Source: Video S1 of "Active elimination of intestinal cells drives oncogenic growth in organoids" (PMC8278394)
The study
The authors grow organoids from mouse small intestine in 3D gel, either from wild-type cells alone, from intestinal cancer cells alone, or from the two mixed together. They film them to ask whether the two cell populations affect each other.

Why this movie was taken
It is the pure wild-type condition, filmed for comparison with pure cancer and mixed organoids. No cancer cells are included in this culture. The wild-type cells carry membrane-bound tdTomato (magenta), which outlines the cells; there is no nuclear marker in this movie. Cultures were started from small clumps of dissociated cells, embedded in basement membrane extract, and grown in medium with EGF, Noggin and R-spondin. Single panel; each frame is a 3D reconstruction from confocal live imaging. The printed clock runs from 0 h to 55 h over 56 frames, so about 1 h per frame. The scale bar is probably 50 µm, as given for the matching figure.

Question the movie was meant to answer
How do the size and shape of an organoid made only of wild-type cells behave over about two days?

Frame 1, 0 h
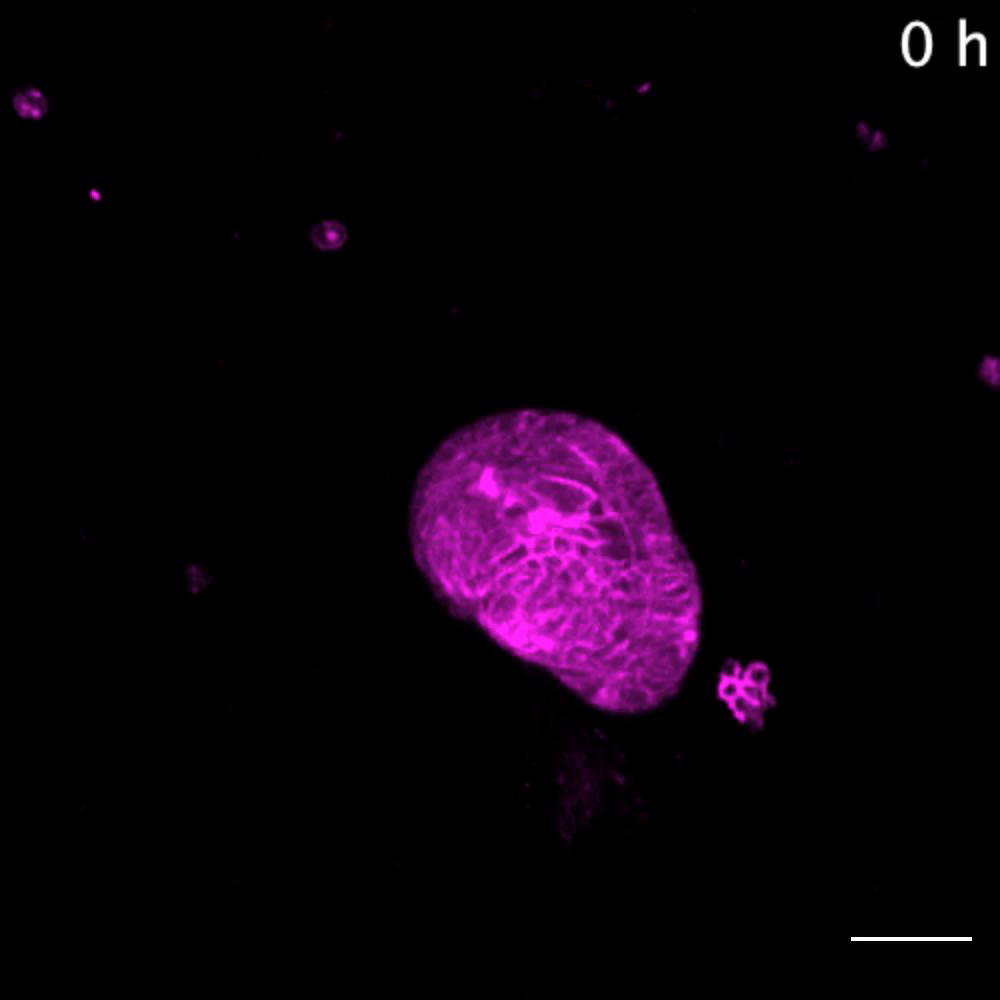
A small intestinal organoid is a closed, single-layered epithelium that rebuilds crypt-like tissue in a dish. Its cells normally rest their basal sides on the surrounding matrix and point their apical, brush-border sides into a lumen. In other work, Lgr5 stem cells and Paneth cells gather in buds, where Wnt, Notch and EGF signals sustain division, R-spondin amplifies Wnt and Noggin blocks BMP-driven differentiation. Daughter cells become absorptive or secretory, and old cells are shed into the lumen. Size and shape thus reflect division, loss, lumen pressure and epithelial contraction. This all-wild-type culture asks what that balance does when no cancer cells are present.

The organoid has already sealed into a smooth, egg-shaped body, roughly 140 by 100 µm if the bar is 50 µm. Membrane tdTomato outlines tightly packed cells, most clearly in the narrower half, and a shallow dent on one flank may mark the border of an early crypt domain, though no bud stands out yet. The intense patches inside are probably crowded apical membranes or shed cells in a lumen; the reconstruction cannot separate these. A small cluster of rounded cells sits beside it, and scattered single cells or fragments have not formed epithelium.

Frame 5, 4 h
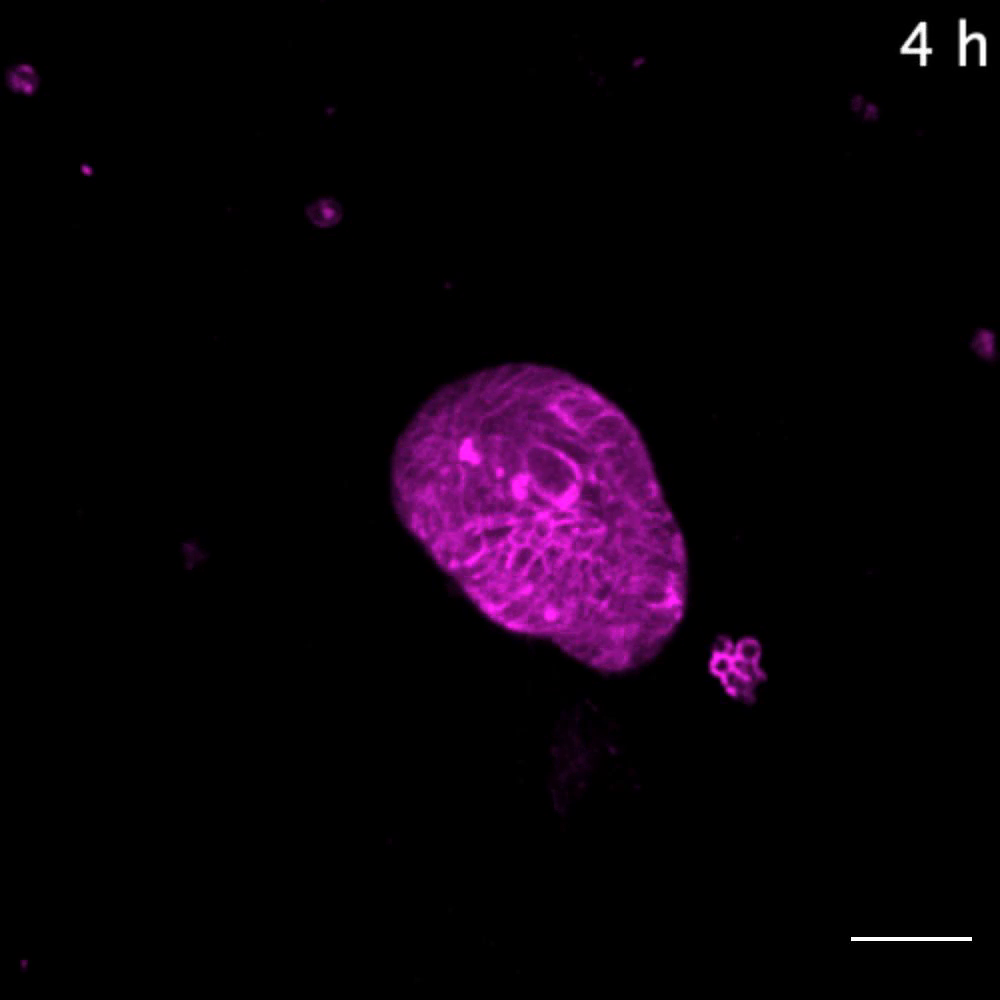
The wild-type epithelium rearranges internally while its size barely changes: the body stays egg-shaped and its extent differs by only a few percent, too little to establish growth. Over four hours, any division is probably adding little volume or is offset by cell loss, though without a nuclear marker neither can be counted.

From 2 h on, membrane tdTomato shows cell outlines shifting. (The first hour looks identical and may be a repeated image.) The dense central patch gives way to a rounded, membrane-bounded space about 20 µm across, wider than the neighbouring cells, with elongated cells fanning out beside it. This could be part of a lumen lined by apical membranes or one swollen cell; a slight turn of the organoid, which moves several micrometres relative to nearby debris, could also expose it.

The mid-flank dent has smoothed, weakening its reading as a crypt border; a shallow indentation remains nearer the narrow end. The neighbouring cluster keeps its form.

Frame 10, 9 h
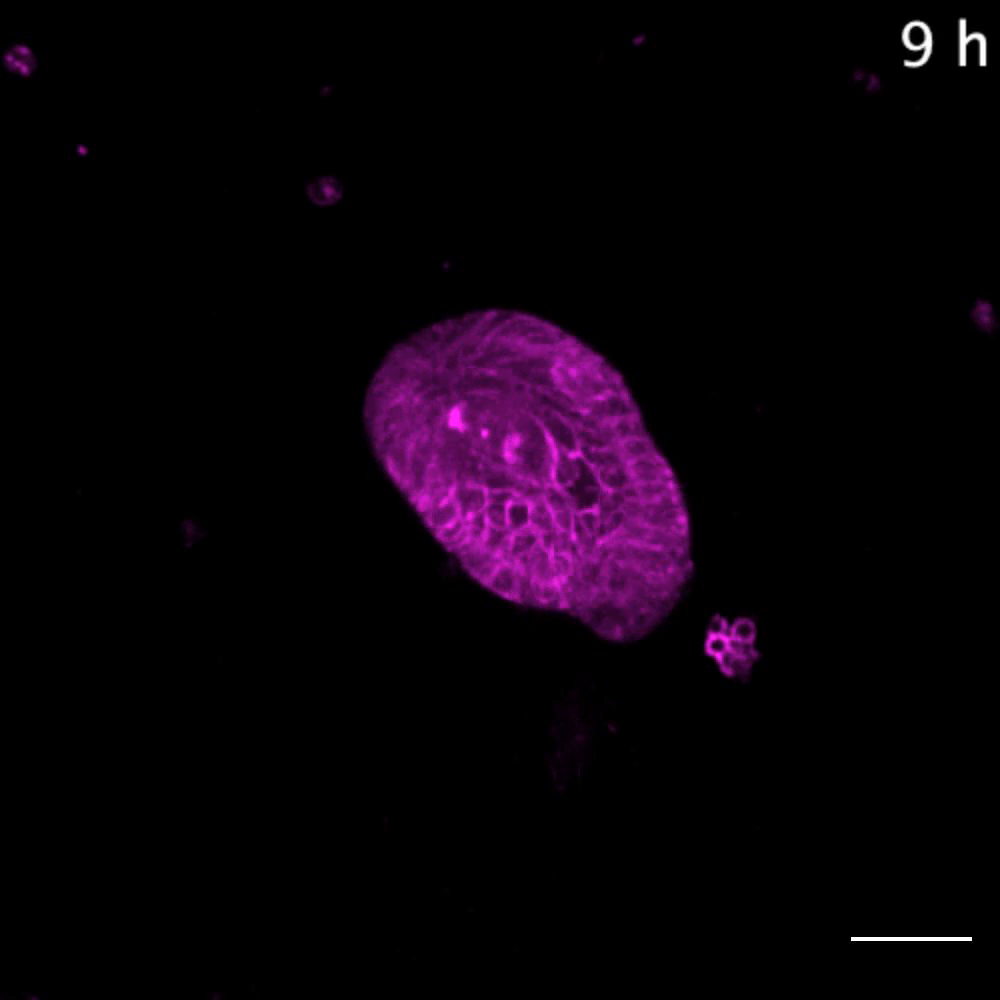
The wild-type epithelium now enlarges modestly: the organoid gains about 10% in length and less in width, with the broad end advancing roughly 10 µm relative to nearby debris. Division and cell growth, lumen filling, or both could drive this; the outlines alone cannot apportion them. The egg shape and the shallow indentation near the narrow end persist, with no clear bud.

Along the flank, membrane tdTomato resolves a mosaic of polygonal cells by 7–8 h, where narrow, elongated profiles dominated at 6 h. The opposite flank shows membranes lying across the epithelium, as expected of columnar cells seen side-on. The mosaic therefore probably shows such cells end-on, through tilting, rearrangement or a slight turn of the organoid; some rounder profiles could be dividing cells.

The rounded space loses its outline by 5 h, leaving a curved membrane edge, so it was not a stable, round lumen in this view. The intense patches in the broad half largely keep their places, consistent with retained luminal material or crowded apical membranes.

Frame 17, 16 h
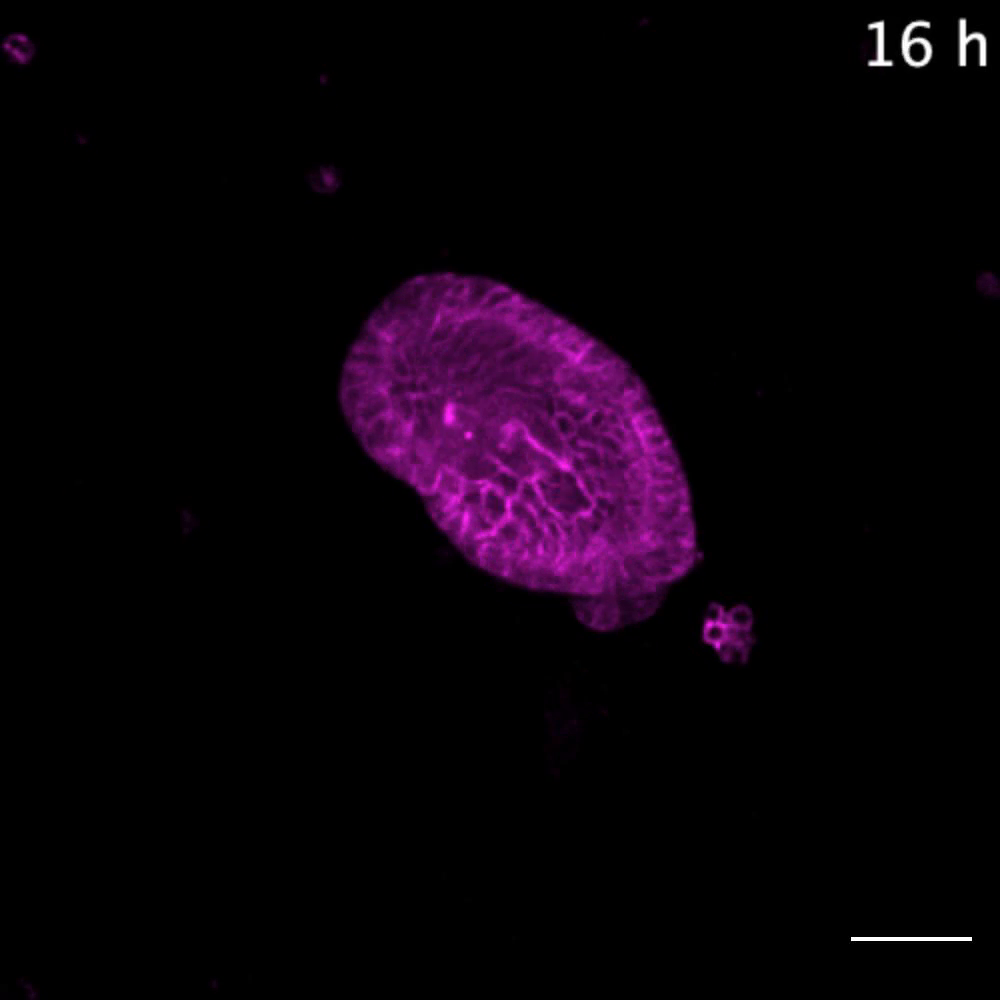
The wild-type epithelium keeps enlarging slowly while its outline begins to segment. The broad end advances roughly 10-15 µm beyond the drift shared with nearby debris, whereas the narrow end hardly moves, so the organoid lengthens by nearly 10% over seven hours. A notch appears on the flank by about 12 h and persists, setting the broad half apart from the polygonal-cell region. It may be an early domain boundary, formed by local contraction or by neighbouring regions expanding unevenly.

In the broad half, membrane tdTomato now resolves a rim of radially arranged cells around a dimmer interior, supporting columnar epithelium around a lumen. Some rim profiles are rounder, as expected of mitotic cells, but divisions cannot be confirmed. Beside the mosaic, a dark, membrane-bounded space about 20 µm wide stays open.

The tip of the narrow end is a distinct, dimmer cap throughout these hours, at little over half the brightness of the body and set off by the shallow indentation. Between 15 and 16 h its border sharpens, so it reads as rounded lobes partly behind the brighter main body. The lobe is therefore existing tissue rather than a new outgrowth. So sudden a change of border suggests turning or folding more than growth; an incipient bud remains possible.

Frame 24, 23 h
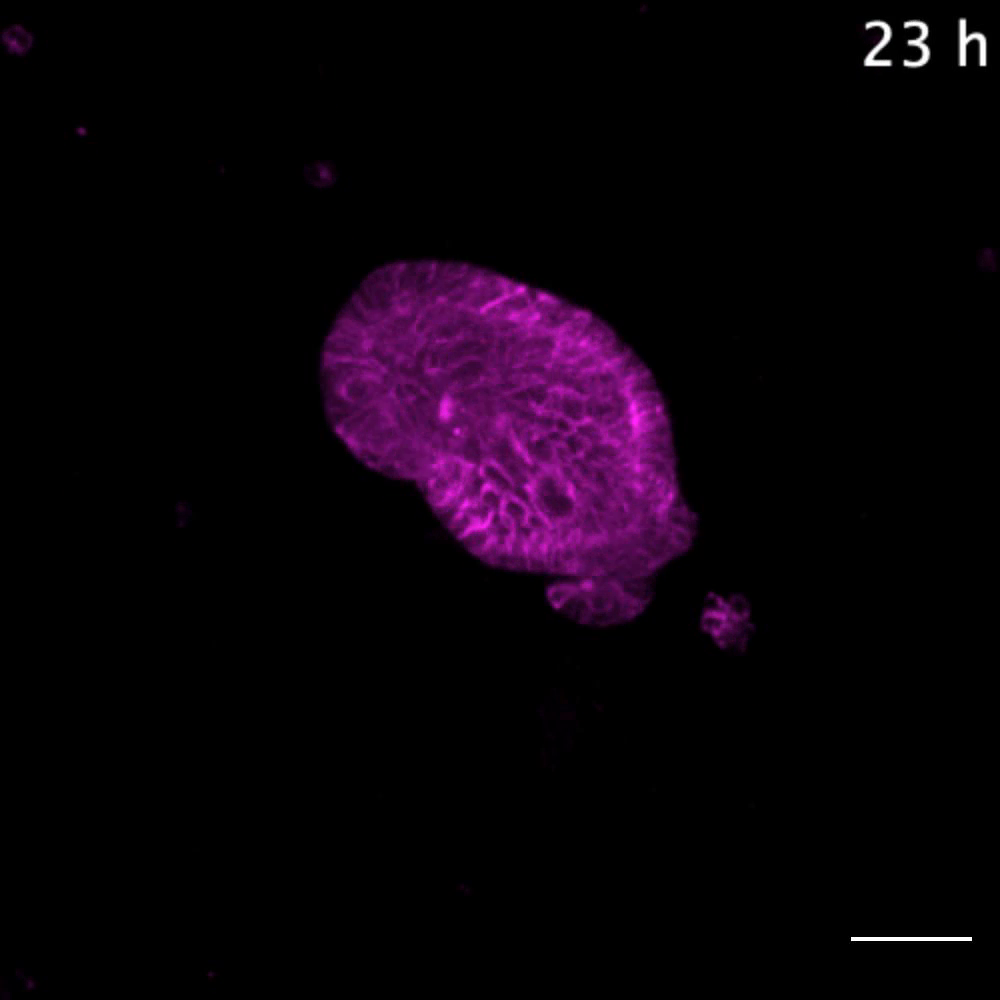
The wild-type epithelium reshapes more than it grows in these seven hours, with a small lobe at the narrow end becoming an early bud candidate. Its projected area rises only about 7%, or 1% an hour. The lobe, about 40 µm across, persists from 16 h; by 23 h a sharper cleft separates it, its cells fan outward, and a second small bulge appears at the tip beside it. That persistence weakens my earlier preference for turning or folding alone. Local apical constriction and division could drive budding, though without Lgr5 or Paneth markers crypt identity is a guess.

The broad end advances about 7 µm beyond shared drift and bulges over the flank notch, while the main body retreats slightly at the narrow end, so it becomes rounder with little net growth.

The dark, membrane-bounded space beside the mosaic, open since about 9 h, lasts throughout, too long for a mitotic cell; it may be a mucin-filled goblet cell or a lumen pocket. The neighbouring cluster loses its round outlines by 22-23 h, probably through cell deterioration.

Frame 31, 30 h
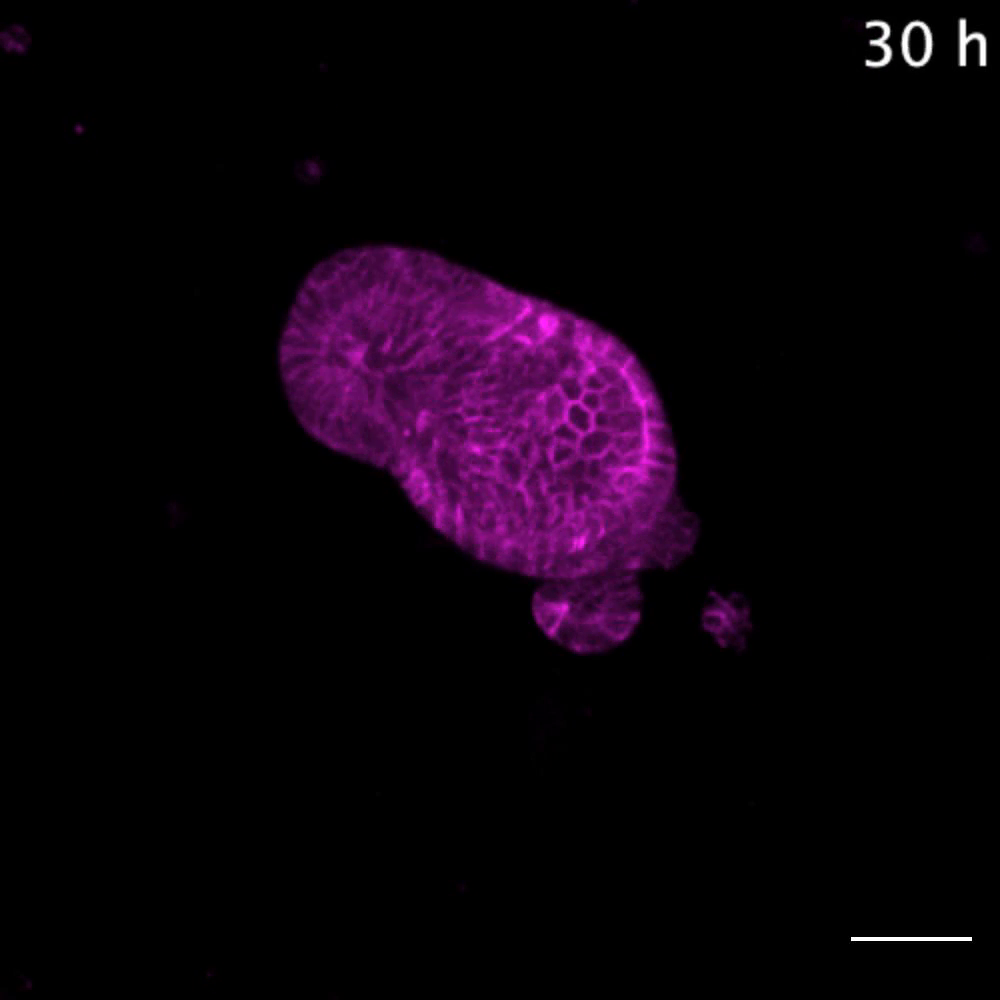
The wild-type epithelium is now sorting into distinct domains, and the broad half is becoming a crypt-like bud. It advances roughly 15 µm beyond nearby debris drift, while the flank opposite the old notch turns concave, so a waist forms. This supports the notch as a domain boundary. From 26 h, the bud's narrow columnar cells increasingly fan around a central focus, a bright spot by 30 h, as expected if their apical sides converge on a small lumen. Apical constriction and division probably drive this, though neither is directly visible.

The body beyond the waist has a different architecture. From 28 h, membrane tdTomato shows broad polygonal cells about 10 µm across, and a bright arc just inside the flank probably marks the apical surface. These may be villus-like enterocytes, although turning could also bring them into view. A bright rounded body also appears in this flank by 30 h, possibly a shed or secretory cell.

The small lobe extends about 10 µm, strengthening the case for a true bud. From 28 h one wedge-shaped cell at its edge stands out, broad at the outer surface and brightest at its inner, probably apical, point. The dark space shrinks around 26 h and is gone by 27-28 h, through emptying, closure or loss from view.

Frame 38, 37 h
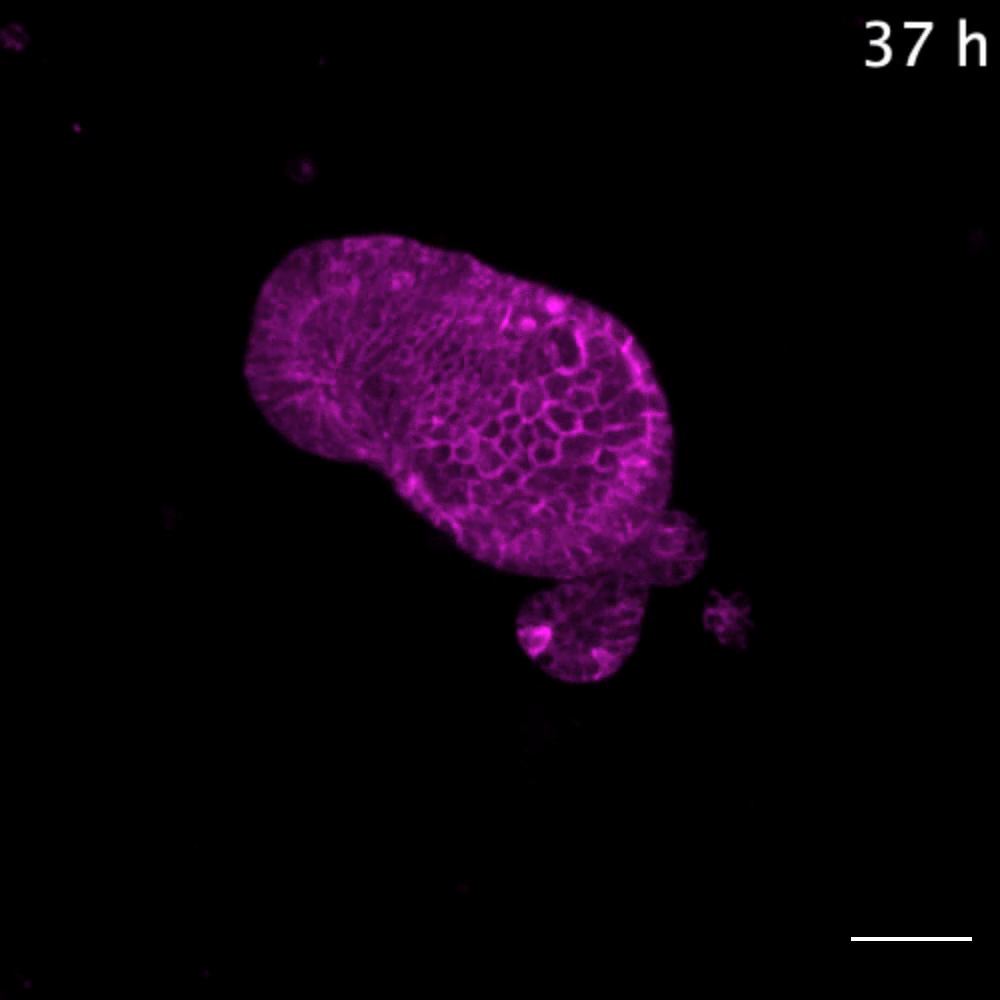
The wild-type epithelium keeps adding tissue mainly at its buds while the body between them changes little. The broad bud advances roughly 14 µm beyond debris drift, and the small bud lengthens by about 12 µm; the body's flank moves out by only about 4 µm. The second bulge beside the small bud now resolves into a rounded lobe of distinct cells, a third bud candidate. This fits division concentrated in crypt-like domains, as tracked in other intestinal organoids (PMC9708068), though some of the body's new cells could be balanced by shedding.

In the small bud, the wedge-shaped cell grows compact and much brighter, and a second bright cell becomes clear near the tip by 32-33 h. They may be Paneth cells, or cells rounding up or dying. The bright rounded body in the body's flank persists and gains a smaller companion, so neither is a brief event such as a division.

In the body, the polygonal mosaic spreads from a small patch to most of the visible surface by 36-37 h, with larger cells away from the waist and smaller ones toward it. That gradient supports a villus-like domain grading into crypt, although turning could add to the spread. The broad bud's fanning cells blur, then reappear, and the notch comes and goes, so neither shows steady constriction.

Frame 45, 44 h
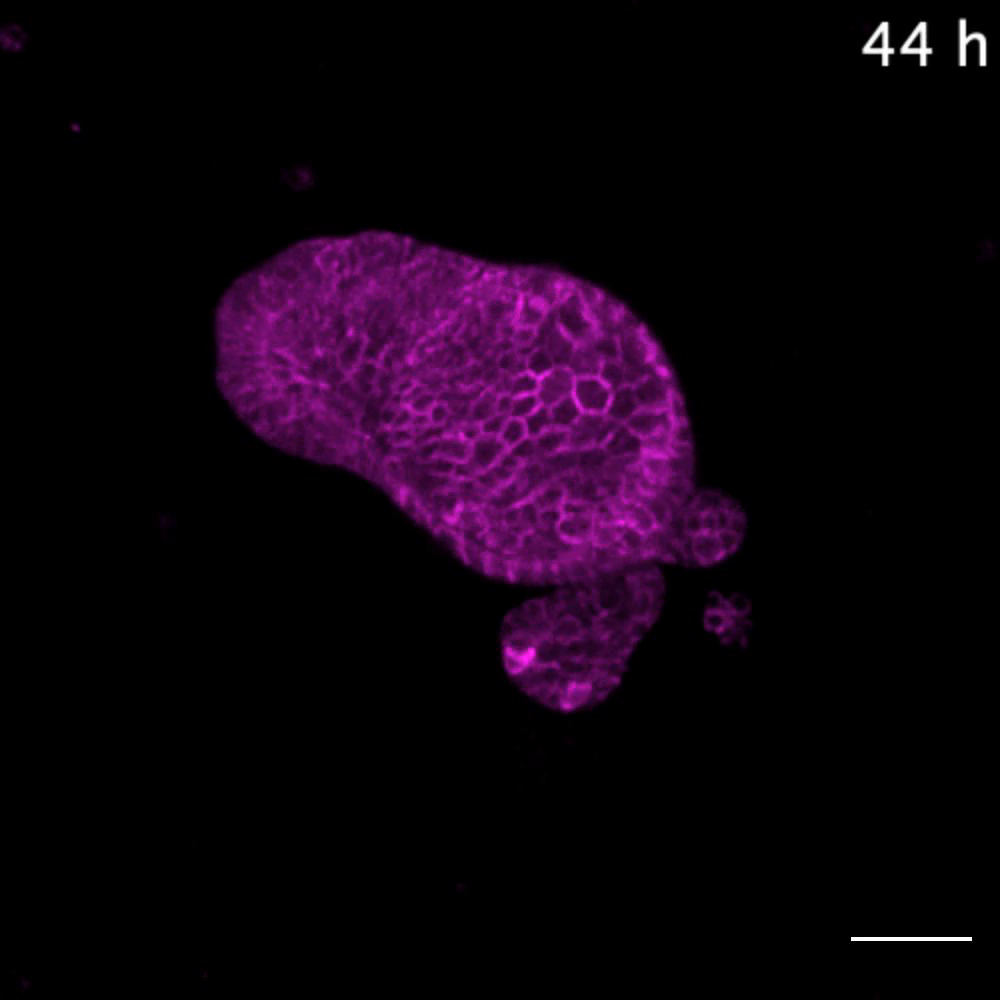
The wild-type organoid keeps lengthening its buds, and the body between them now enlarges too. The broad bud advances roughly 12 µm beyond debris drift. Its fanning cells' focus moves outward with the tip, as expected if its lumen extends as the epithelium grows. The small bud's tip moves out about 12 µm on a longer stalk, and the third bud rounds up beyond a narrow neck. Division in the buds probably supplies these cells.

The body bulges about 8 µm on its outer flank, through added cells, spreading or lumen filling. The size gradient persists: small polygons become clear toward the waist by 42–43 h, while some cells farther away reach about 15 µm. This fits crypt cells maturing into villus-like enterocytes, although shifting views prevent tracking them.

The small bud's two bright cells persist at its edge for seven hours, changing shape. That argues against mitosis and makes rapid death less likely, so Paneth identity is more plausible but unproven. The waist's sharp notch opens into a smooth curve, so the boundary is not progressively tightening.

